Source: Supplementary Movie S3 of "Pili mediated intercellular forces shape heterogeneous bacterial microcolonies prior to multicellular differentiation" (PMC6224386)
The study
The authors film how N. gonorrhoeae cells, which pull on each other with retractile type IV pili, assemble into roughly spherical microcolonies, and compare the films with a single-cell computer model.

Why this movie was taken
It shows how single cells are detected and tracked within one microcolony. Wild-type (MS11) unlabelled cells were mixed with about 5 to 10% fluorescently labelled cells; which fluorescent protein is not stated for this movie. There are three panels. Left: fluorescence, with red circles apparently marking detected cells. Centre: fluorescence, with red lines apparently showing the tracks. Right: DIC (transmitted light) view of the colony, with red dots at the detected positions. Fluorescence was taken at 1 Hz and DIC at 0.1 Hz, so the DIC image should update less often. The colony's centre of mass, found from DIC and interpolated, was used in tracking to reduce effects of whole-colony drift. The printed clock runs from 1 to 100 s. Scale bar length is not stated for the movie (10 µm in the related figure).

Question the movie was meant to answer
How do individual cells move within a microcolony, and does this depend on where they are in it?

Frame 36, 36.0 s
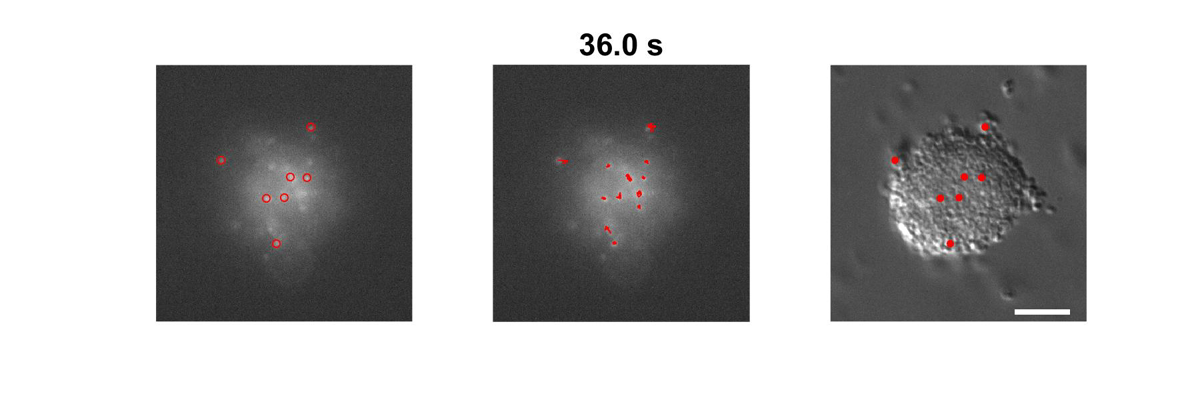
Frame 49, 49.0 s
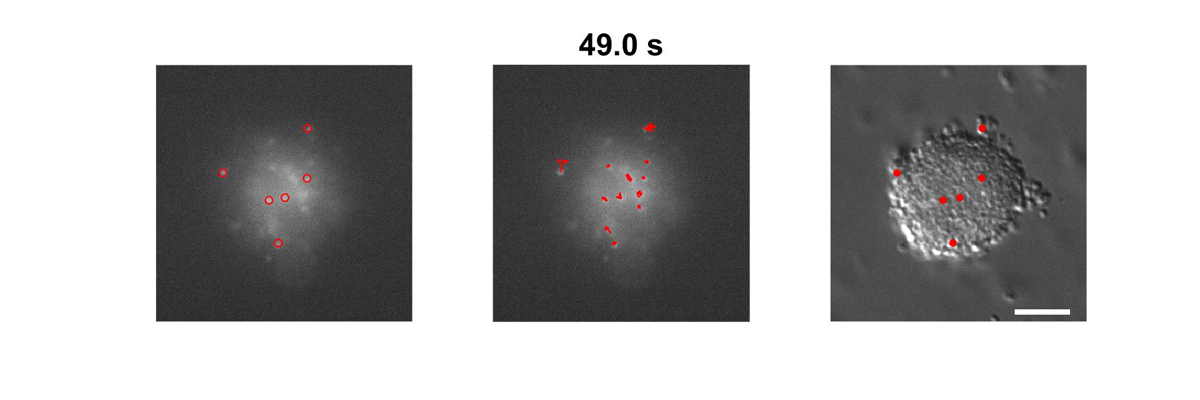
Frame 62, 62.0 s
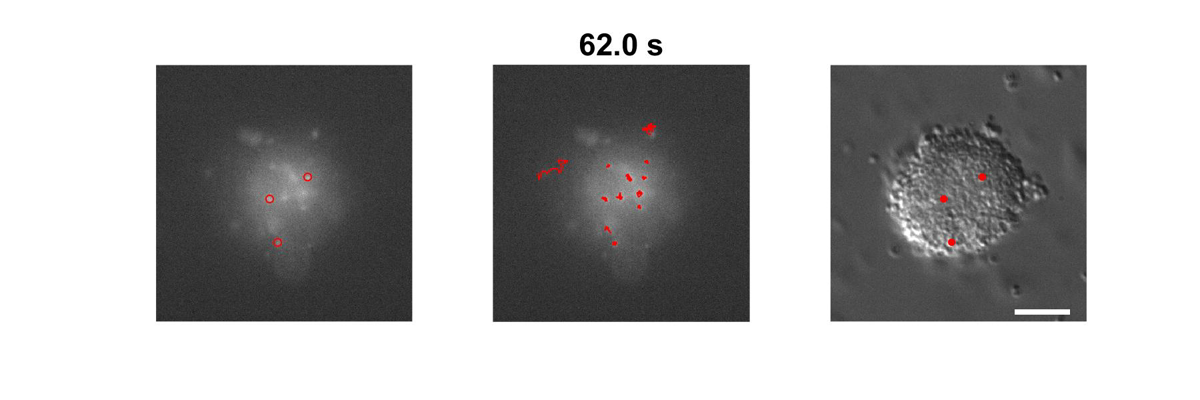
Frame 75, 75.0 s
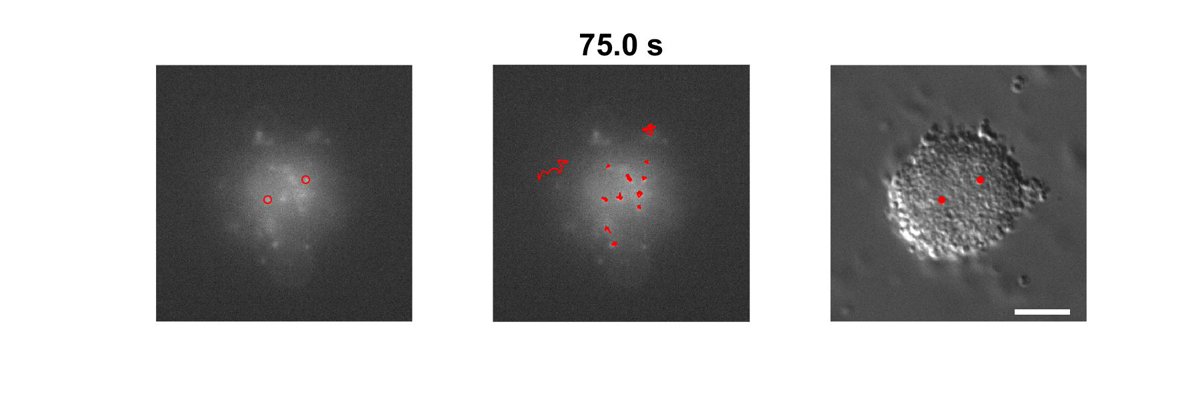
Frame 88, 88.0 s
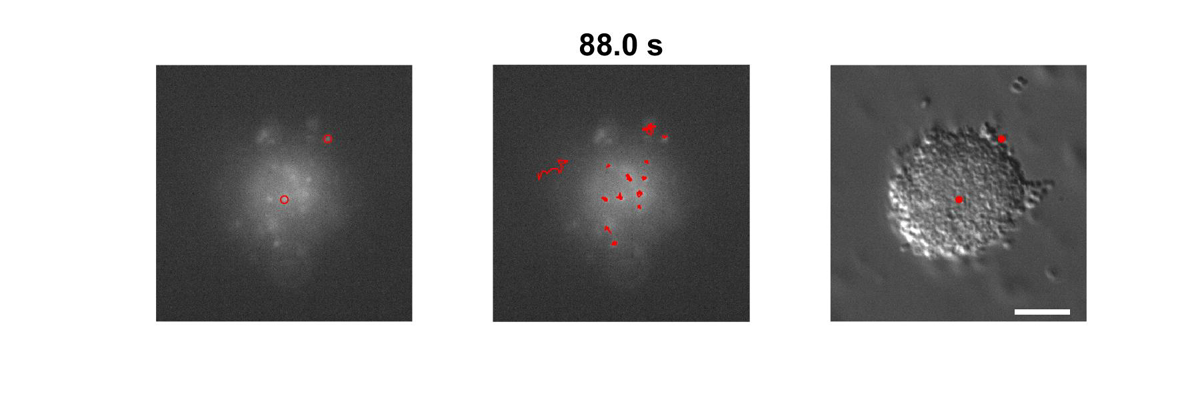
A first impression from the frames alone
A left rim gonococcus leaves the outline and is apparently reeled back to a different rim site. Frames: the labelled left rim cell moves almost 4 µm outward (if the bar is 10 µm) between 51 and 59 s, fades, and a faint untracked spot then moves inward to a rim site about 2 µm along the edge from where it left. Established: most gonococcal pili are only about a micrometre long, so this reach is at the limit of an ordinary tether. Inference: detachment, reaching and recapture could let edge cells sample new partners without being lost. The mean speeds, roughly 0.5 µm/s out and 0.3 µm/s back, are below the 1-2 µm/s of free single-pilus retraction. They suggest a loaded, intermittent or substrate-coupled process. Identity during the faint phase is not certain.

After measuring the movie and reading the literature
Edge bacterium drifts out, apparently pulled back
In one microcolony, 1 of 16 labelled edge spots moved about 4 µm outward in roughly 12 seconds, dimmed abruptly at its farthest point, and an apparently continuous dimmer spot then came back at the same speed to a rim site about 2 µm away; whether it is the same cell, and whether a pilus pulled it, was not seen.

The decisive tests, seeing a pilus bridge the gap and following the cell in 3D through its faint phase, cannot be made with this movie. What follows is one event in 1 of 16 rim tracks.

Gonococci in a microcolony are held together by pili that extend, bind and retract. Surface cells have fewer partners, so they should sometimes come loose. The labelled cell at the left rim is quiet until about 34 s, with steps near 0.2 µm per second. It then becomes loose, with a 2 µm hop, while still at the rim. From about 48 s it moves outward, from 11.8 to 16.0 µm from the colony centre at 60 s. A dimmer spot continues from the same place and is back at 12.0 µm by 72 s, about 2 µm from the old site. Both legs run at about 0.35 µm/s. Colony drift is at most 0.3 µm per 10 s.

The first reader's observation therefore holds, with two corrections. Departure starts nearer 48 s. The colony overhangs there out of focus, so the cell's centre passed the blurred edge by only about 1.5-2 µm. That is less extreme for pili whose lengths are exponential with a characteristic 0.8-1.2 µm.

On the way out, sideways steps scatter three times more than in-and-out steps, whichever centre or localisation is used. That fits a cell swinging on a slowly lengthening link. But on the way back, once the poor frames are dropped, the difference is weak (7 steps), and several other rim spots also jitter more sideways than inwards. It supports a tether without proving one.

Identity is the weakest point. The light halves between 60 and 61 s and does not recover, with no matching change in the colony. The spot is at the noise limit at 65-66 s. A sharp DIC cell at 61 s lies 1.7 µm from it. I put the same cell at about 70% and a tether at about 50%. The speed is below single-pilus elongation, and crawling on the glass is possible.

The paper draws the outward track in this movie but not the return, and pools such motion into a surface diffusion coefficient. The other movies are too slow. Pilus tugging, rupture and capture are known. I found no printed account, in the papers searched, of one rim cell going out and back.

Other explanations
1. Free diffusion and chance re-contact, about 15%. For: sideways SD 0.83 µm/s fits D about 0.35 µm²/s. PMC4565587 uses 0.6. Against: for 51-59 s, displacement and step SD are jointly met in at most 0.1% of runs at any D tried; with 16 tracks and a chosen window the true odds are less extreme.
2. Two cells, the bright one leaving focus as a dimmer one arrives, about 25-30%. For: sudden halving of light without matching broadening; near-gap at 65-66 s; a sharp DIC cell 1.7 µm away. Against: positions at 60-64 s join within a normal step, with no second spot in that field at 58-71 s.
3. Crawling on the coverslip while still linked, about 15%. For: twitching is normal for the species and can be slow under load. Against: anticorrelated sideways swings. Surface coating and focal height for this movie are not stated.
4. Pulled outward by an unlabelled free cell (the DIC cell at 61 s is farther out), about 5-10%, speculative.
5. Flow: unlikely, since it would have to reverse and return the cell to the same radius; free cells in DIC update every 10 s and could not be tracked, so it is not formally tested.
6. Colony drift: excluded. Rotation does not change radius.
Rivals 2-4 can overlap with one another, so figures do not sum to 100%.

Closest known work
Nearest: PMC6224386 (source, opened). Same: this movie, mobile surface layer, weaker and fluctuating surface attachment. Left as new: one individual out-and-back excursion with its path and timing, a single event.
PMC8914258 (opened, passages): labelled gonococcal pili elongate at 0.86 µm/s, retract without pause, have exponential lengths (characteristic 0.78 µm; 1.15 µm in another control), about 200 per min. Supplies a possible tether, no departing cell.
PMC4565587 (opened, passages): pili pull clusters together across gaps, model pilus length 1.6 µm; colonies, not a rim cell.
PMC4625442 (opened, passages): pilus tug-of-war, rupture and sorting to the periphery; no out-and-back track.
PMC7877761 (opened, passages): within-colony tracking; unpiliated cells are sorted out; no recapture in passages returned.
PMC8132470 (opened, keywords gave no match).
PMC4263163 (title and abstract only): Pseudomonas slingshot.

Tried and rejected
Drift or splicing. Illumination step or ordinary bleaching as the cause of dimming (none in colony light). Simple defocus: earlier frames of equal spot width kept about twice the light; a larger z move is not excluded. Anisotropy as a signature unique to the excursion: rejected, since the highest ratio among other rim tracks, 9.3, is as large, though that track joins points 1.8 µm apart and may hop between neighbours. A second event: none among the other 15 rim tracks. First step statistics used a wrong table column, replaced by a check. Automatic colony segmentation and the DIC edge threshold failed and are not used. Fitted flux in circled frames is affected by the overlay, so light is compared in uncircled frames.

